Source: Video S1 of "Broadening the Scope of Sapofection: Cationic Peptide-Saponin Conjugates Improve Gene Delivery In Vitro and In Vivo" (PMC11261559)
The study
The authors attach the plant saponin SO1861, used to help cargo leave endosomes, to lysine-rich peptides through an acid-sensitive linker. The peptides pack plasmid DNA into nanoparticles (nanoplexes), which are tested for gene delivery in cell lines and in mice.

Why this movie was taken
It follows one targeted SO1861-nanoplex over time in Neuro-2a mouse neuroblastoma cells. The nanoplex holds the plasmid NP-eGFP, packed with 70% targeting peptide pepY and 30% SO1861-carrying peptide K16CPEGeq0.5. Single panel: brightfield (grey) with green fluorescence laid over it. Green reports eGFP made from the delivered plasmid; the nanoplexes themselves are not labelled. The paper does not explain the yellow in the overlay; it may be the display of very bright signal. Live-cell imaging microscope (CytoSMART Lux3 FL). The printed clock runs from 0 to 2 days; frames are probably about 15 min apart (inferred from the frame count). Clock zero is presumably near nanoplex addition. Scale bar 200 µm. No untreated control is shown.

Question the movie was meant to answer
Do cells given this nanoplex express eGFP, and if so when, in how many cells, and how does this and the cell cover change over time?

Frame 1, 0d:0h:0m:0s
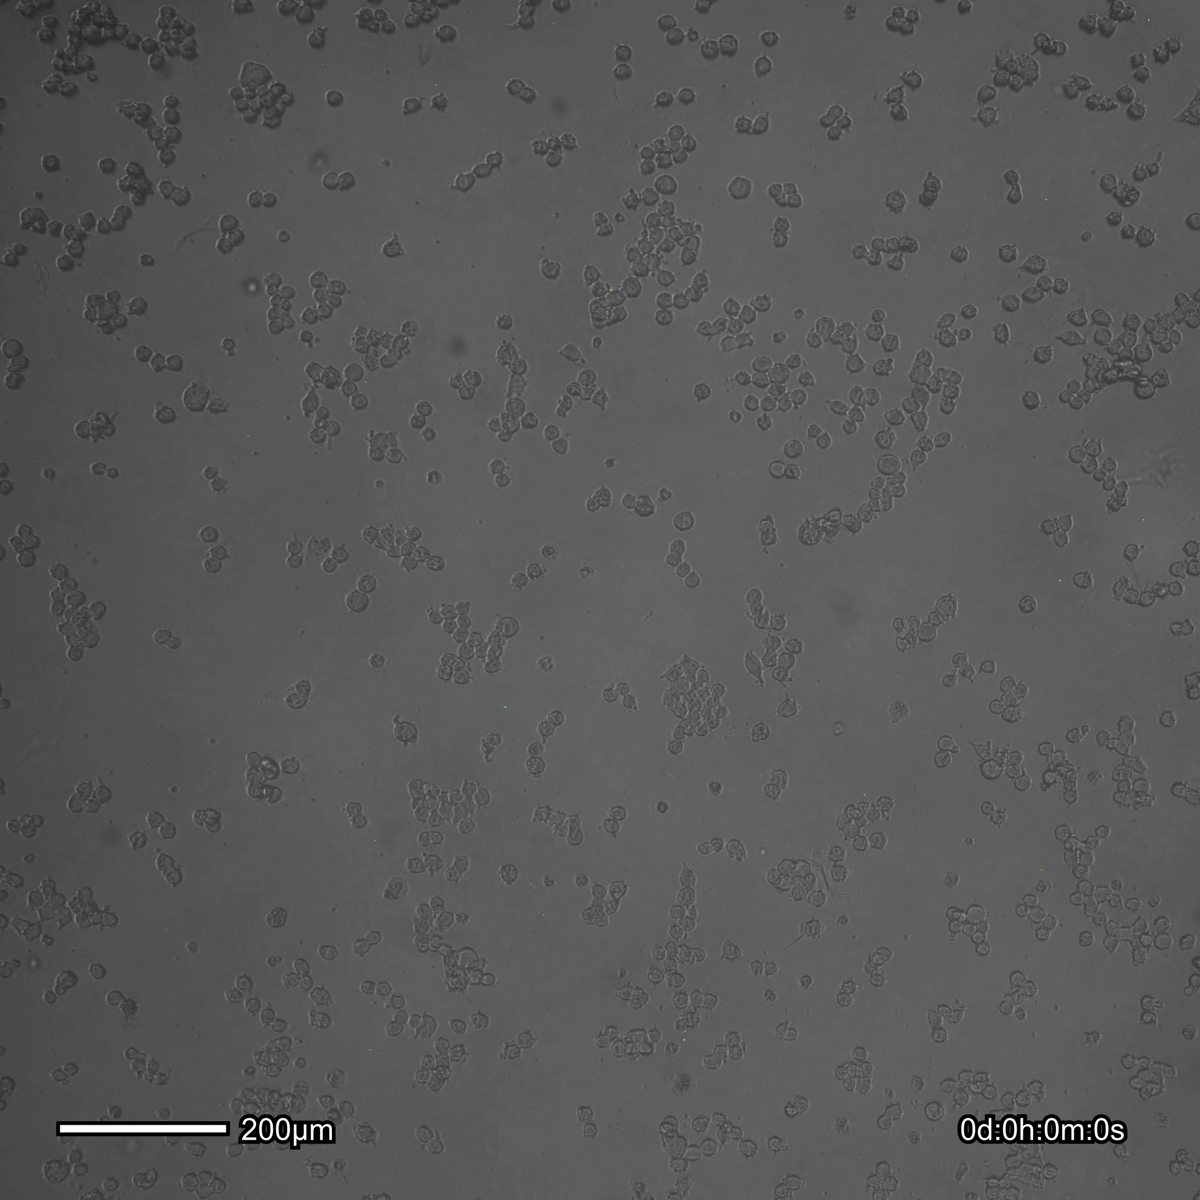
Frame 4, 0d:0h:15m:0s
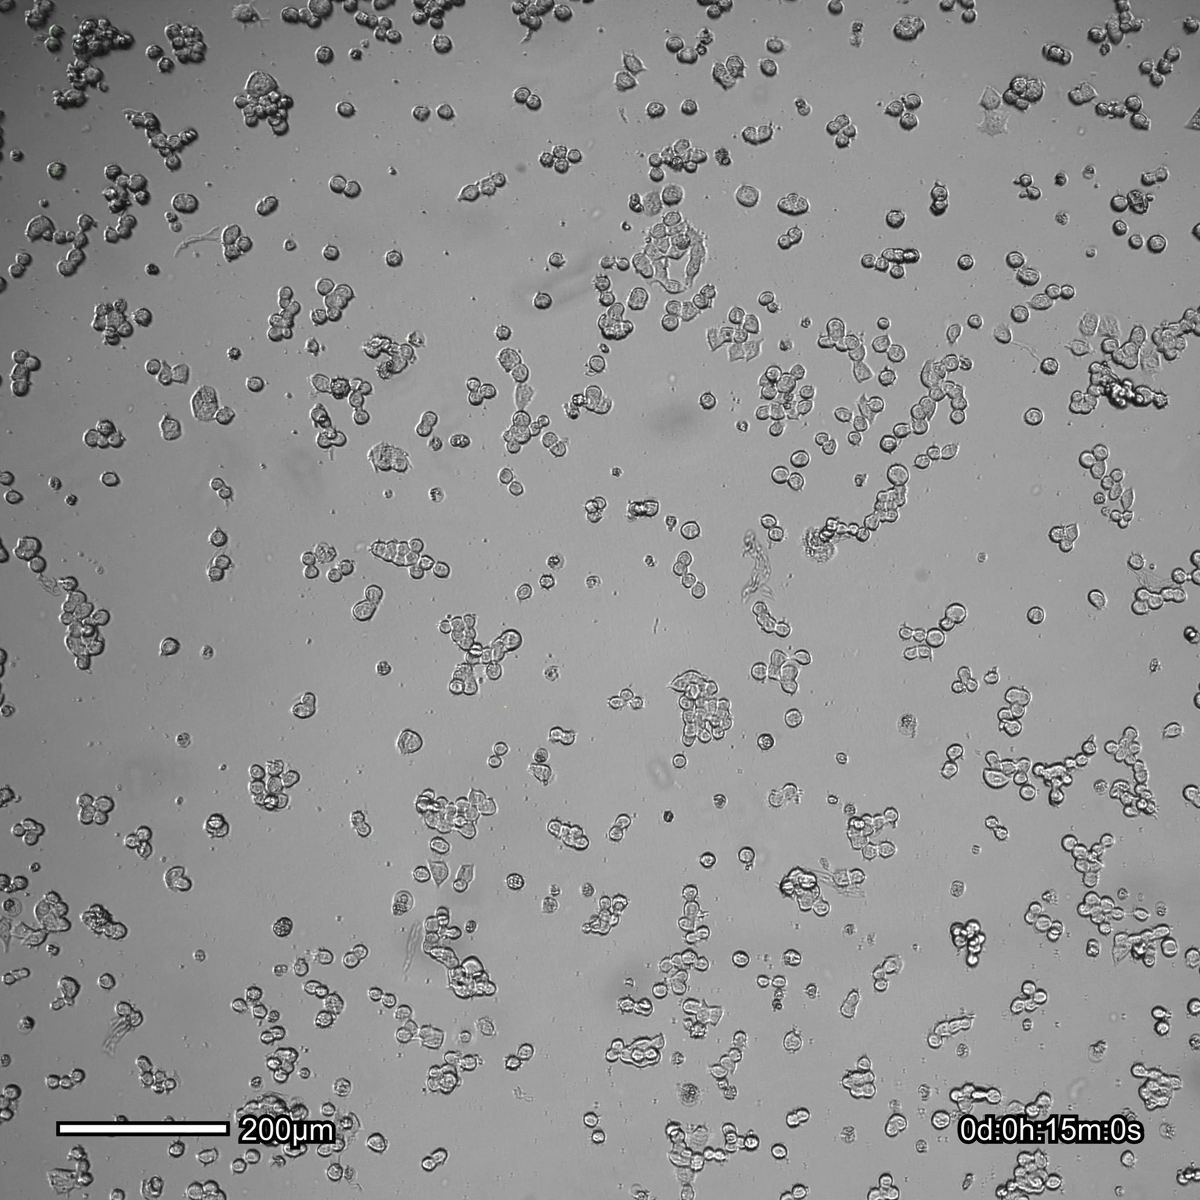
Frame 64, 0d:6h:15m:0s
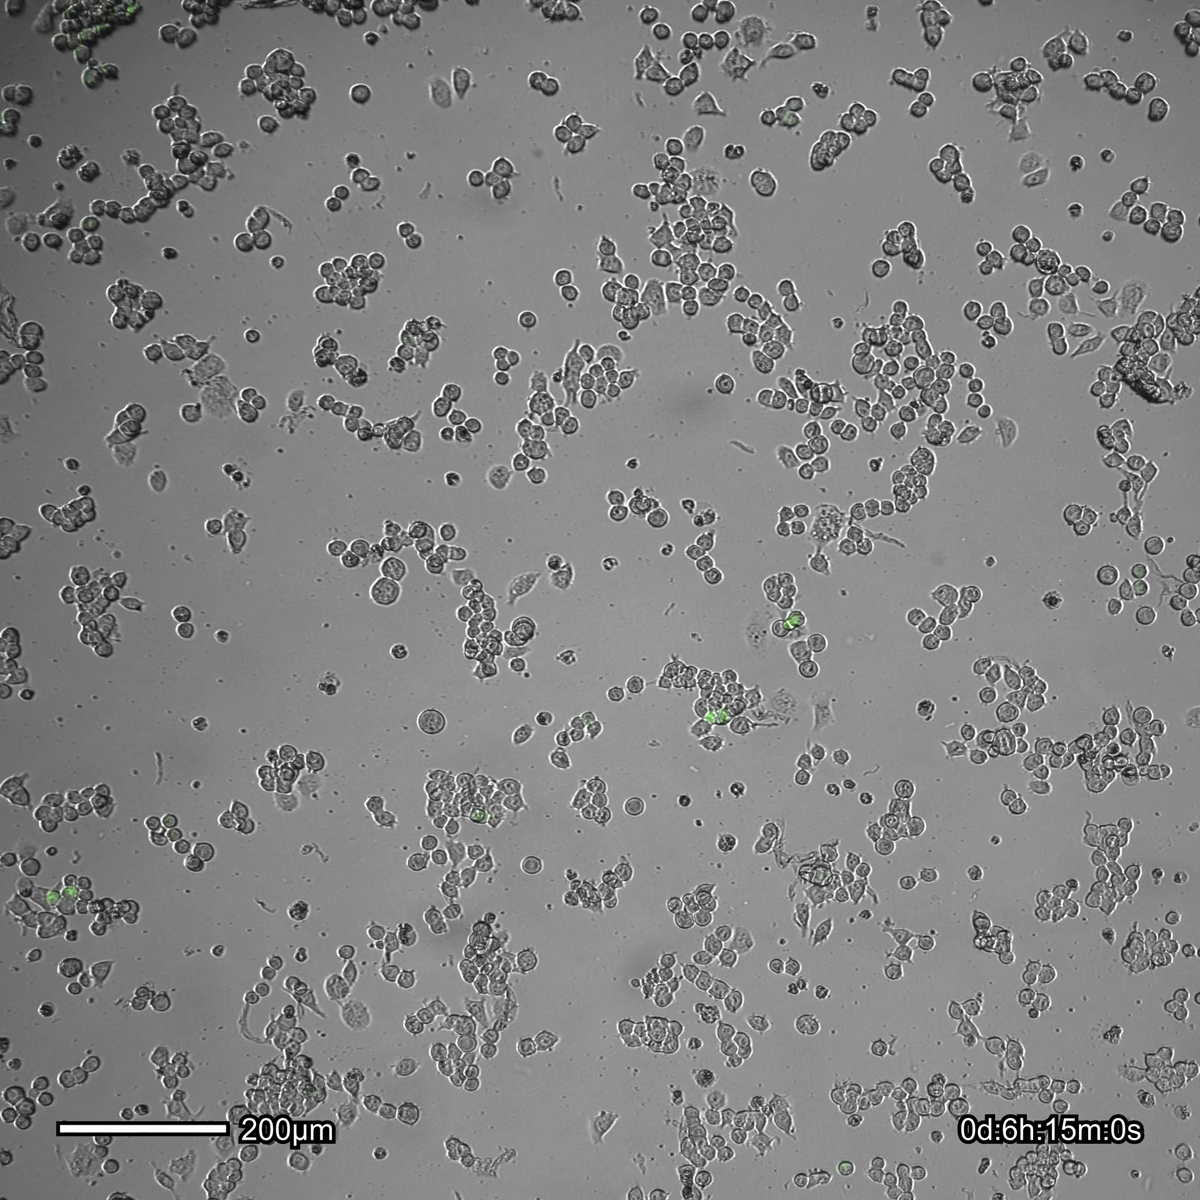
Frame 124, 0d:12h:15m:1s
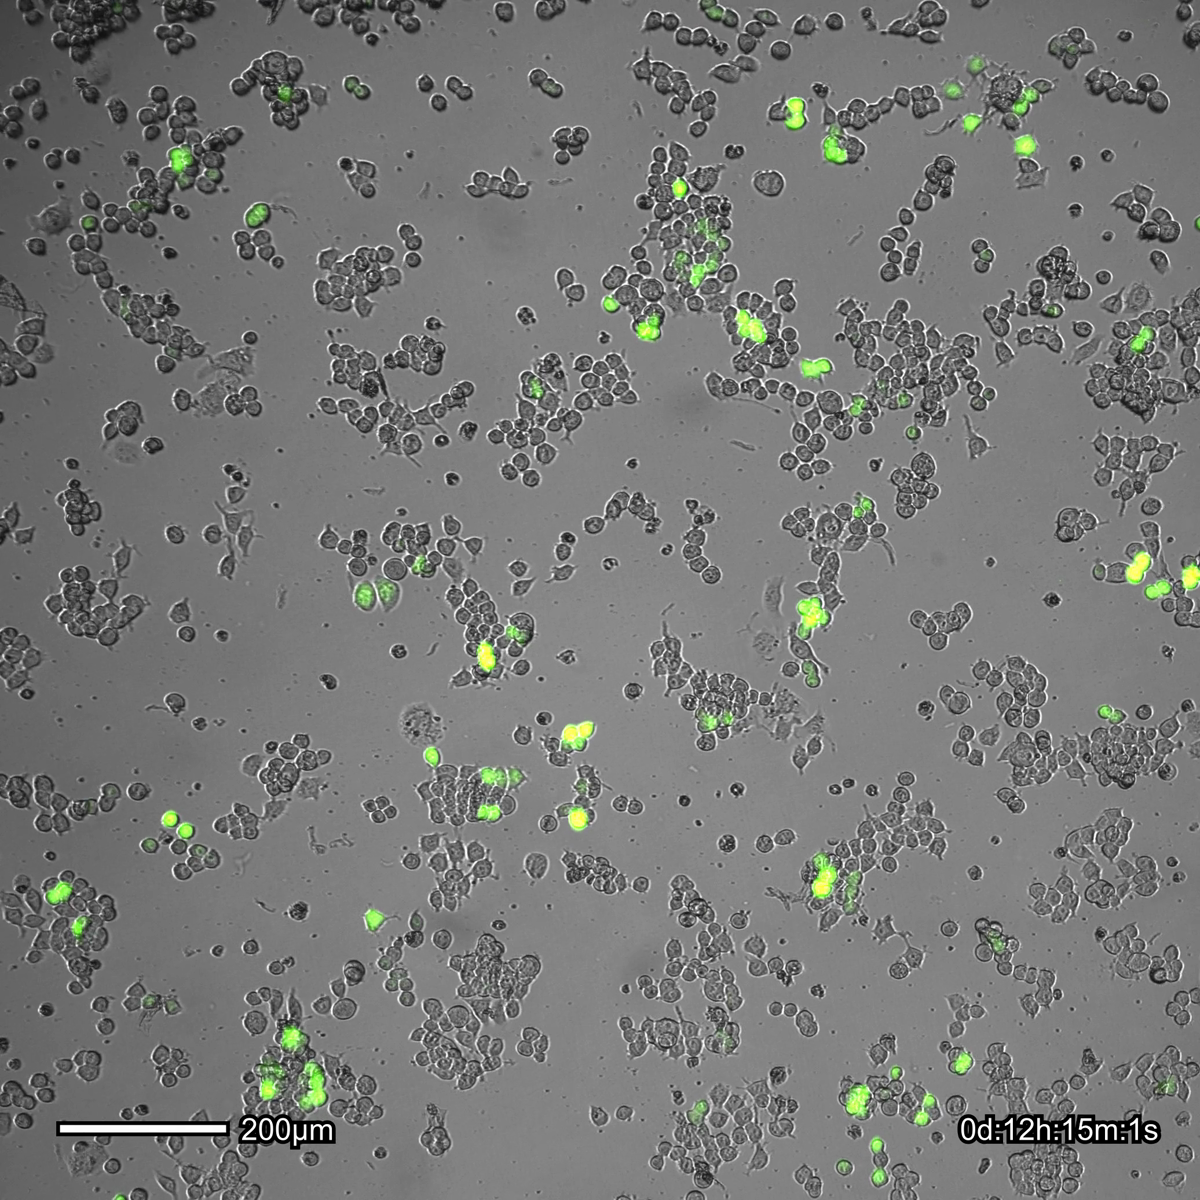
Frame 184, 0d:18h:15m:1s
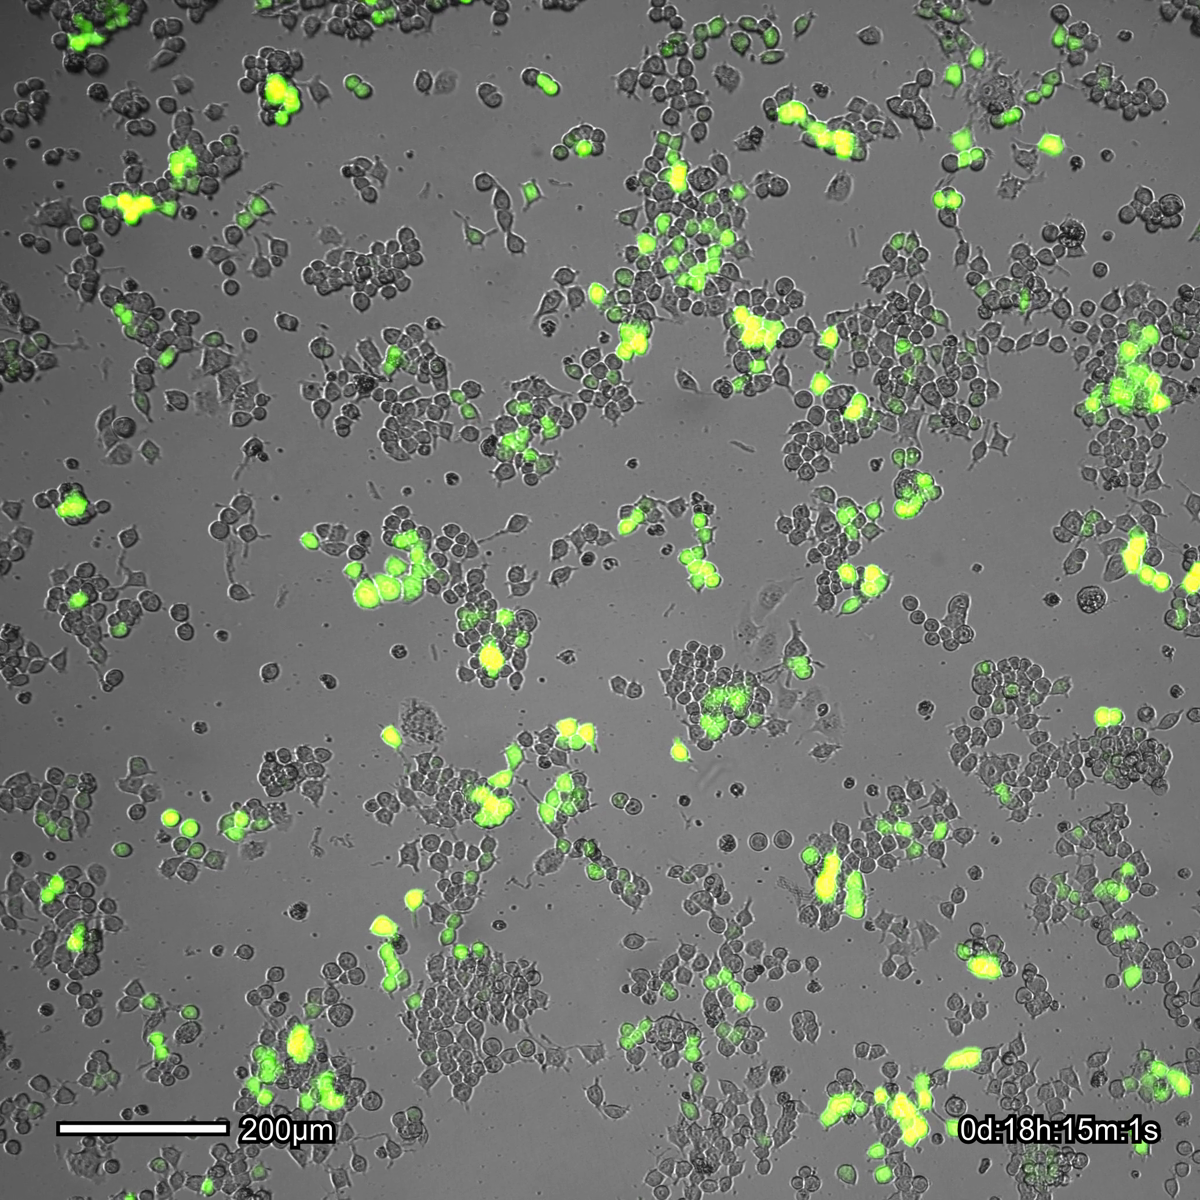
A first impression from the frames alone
A chain that barely changes for about 12 h switches on eGFP almost as one unit. Seen: the chain keeps nearly the same layout, with no obvious rise in cell number, from 2.5 h to 15 h and stays dark. By 16.25 h several members are lit together, and by 20.5 h they are saturated. Established: plasmid in dividing cells often enters nuclei at mitosis. Inference: synchronous onset without an obvious earlier round of division could mean a shared dose and a shared delay such as slow endosomal release, near-synchronous mitoses just before 16 h, or sisters that inherited plasmid from an earlier division. It sets a limit on the simple rule 'divide, then light up 1-1.5 h later'. The contact sheets skip frames, so brief mitotic rounding between 15 and 16.25 h could be missed.

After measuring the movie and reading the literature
Four cells divide together, then eight glow together
A chain of four dark cells seemed to light up as one without dividing, but the skipped frames show all four (4 of 4) dividing within 45 minutes and all eight daughters beginning to glow about 1.25-2 hours later, although elsewhere division alone did not guarantee a glow.

The first reader saw a short chain of Neuro-2a cells stay dark and unchanged for about 12 h, then switch on eGFP together without an obvious division. The shared switch-on is real. The missing division comes from the skipped frames.

The chain has four live cells; an apparent fifth dies near 2.5 h. They hold still and dark until 13:15. Then 4 of 4 divide within 45 minutes, the last with a visible metaphase plate at 14:00. By 15 h the eight daughters lie much where the chain was, which hid the change. Green is zero in all of them through 15:00 and measurable in 8 of 8 by 15:45, 1.25-2 h after the splits. The display floor hides earlier signal. This meets the first reader's own refutation condition.

Is this typical? I scored 12 other onset sites and 12 dark sites, mixed and in grey, before unblinding. Division preceded 8 of 12 onsets by 1.25-3 h; three were unclear. At the last, a faint green cell had walked in and its history was lost. Among 11 usable dark sites none had a clear earlier central division, five were unclear, and one had an adjacent division.

Division is not enough. Of 14 mothers followed forward in hand-picked places, at least 7 gave green daughters. The clearest contrary case is another group in which three neighbours divided almost in step at 15:30-16:15, with no green daughters through 32 h. In a clump next to the chain, four cells split between 21:00 and 23:45, and the first green pair came about 3.25 h after its likely mother split. So the delay varies, and dividing in step does not by itself produce a shared switch-on.

The best reading is that mitosis gated the time of expression in this chain, while loading or release, which the movie cannot show, decided that the chain would light at all. Plasmid entry through reforming nuclei and kinship of the four cells are inferred, not seen. With one movie and no labelled plasmid, neither can be tested here.

The source paper reports first eGFP at 5.5 h and field-wide curves (Figure 5B); the passages, figures and supplement I read do not link onset to division. The rule itself is published: PMC8776997 saw reporter only after mitosis, median 150 min, usually similar in both daughters, with some cells never lighting. What remains new is only a tidy example with another carrier and cell line. The finding does not limit the idea that cells divide and then light; it illustrates it, with the known caveat that not all that divide will light.

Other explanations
1. Shared slow endosomal release, independent of division (about 0.06). For: shared place, perhaps shared dose; groups that divide can stay dark. Against: all four divided 1.25-2 h before lighting, and 8 of 12 other onsets also followed a division. Shared loading may well explain why all eight lit; it is not needed for the timing. A labelled plasmid or galectin reporter would test it and is not in the movie.
2. Plasmid inherited from an earlier division (about 0.01). Against: no chain division from 0:15 to 13:15 and green zero.
3. Display or focus artefact (about 0.01). For: hard display floor. Against: daughters rise at different rates while neighbours stay dark.
4. Chance coincidence (about 0.02). Four independent draws from 62 onset foci span 30 min or less in 0.2% of trials. This is weak evidence, since the chain was picked for being synchronous.
5. Transfer of eGFP between touching cells. Against: all eight rise within 30 min with no bright source beside them. Not excluded between sisters.

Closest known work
PMC8776997 (opened, passages; Commun Biol 2022). SAME: live imaging; reporter from transfected plasmid appears only after mitosis, 2-5 h from chromosome segregation, median 150 min (n=594 HeLa; same median in U2OS); brightness comparable in the two daughters; 68 of 662 cells did not light; entry placed at telophase. DIFFERS: other transfection reagent and cells, labelled plasmid. LEFT AS NEW: only the example itself, a saponin nanoplex in Neuro-2a with four adjacent lineages in step.
PMC6418128 (abstract only): sister cells show correlated, often synchronous reporter transcription; not plasmid delivery.
PMC10559310 (abstract only): cytoplasmic container for transfected DNA, not onset timing.
Two more searches gave nothing closer.

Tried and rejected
- Splice or brightness step: field-wide green area grows smoothly through 15-16.5 h.
- Shared release without division: four divisions are visible.
- Chance: 0.2%, but the chain was selected after the fact.
- 'Division is sufficient': rejected, at least 7 of 14 mothers followed, in hand-picked places.
- 'Always 1-2 h': rejected. In the nearby clump the first green pair came about 3.25 h after its likely mother split.
- Blind test limits: one scorer, 8 of 24 sites unclear, dark sites chosen to stay dark.
- An aside not pursued: a large two-nucleolus cell rounded, flattened again without visible division, and was faintly green by frame 296.
- Errors: a check used transposed coordinates and shows the wrong place, so it is disregarded and replaced by checks. Checks failed on an import.

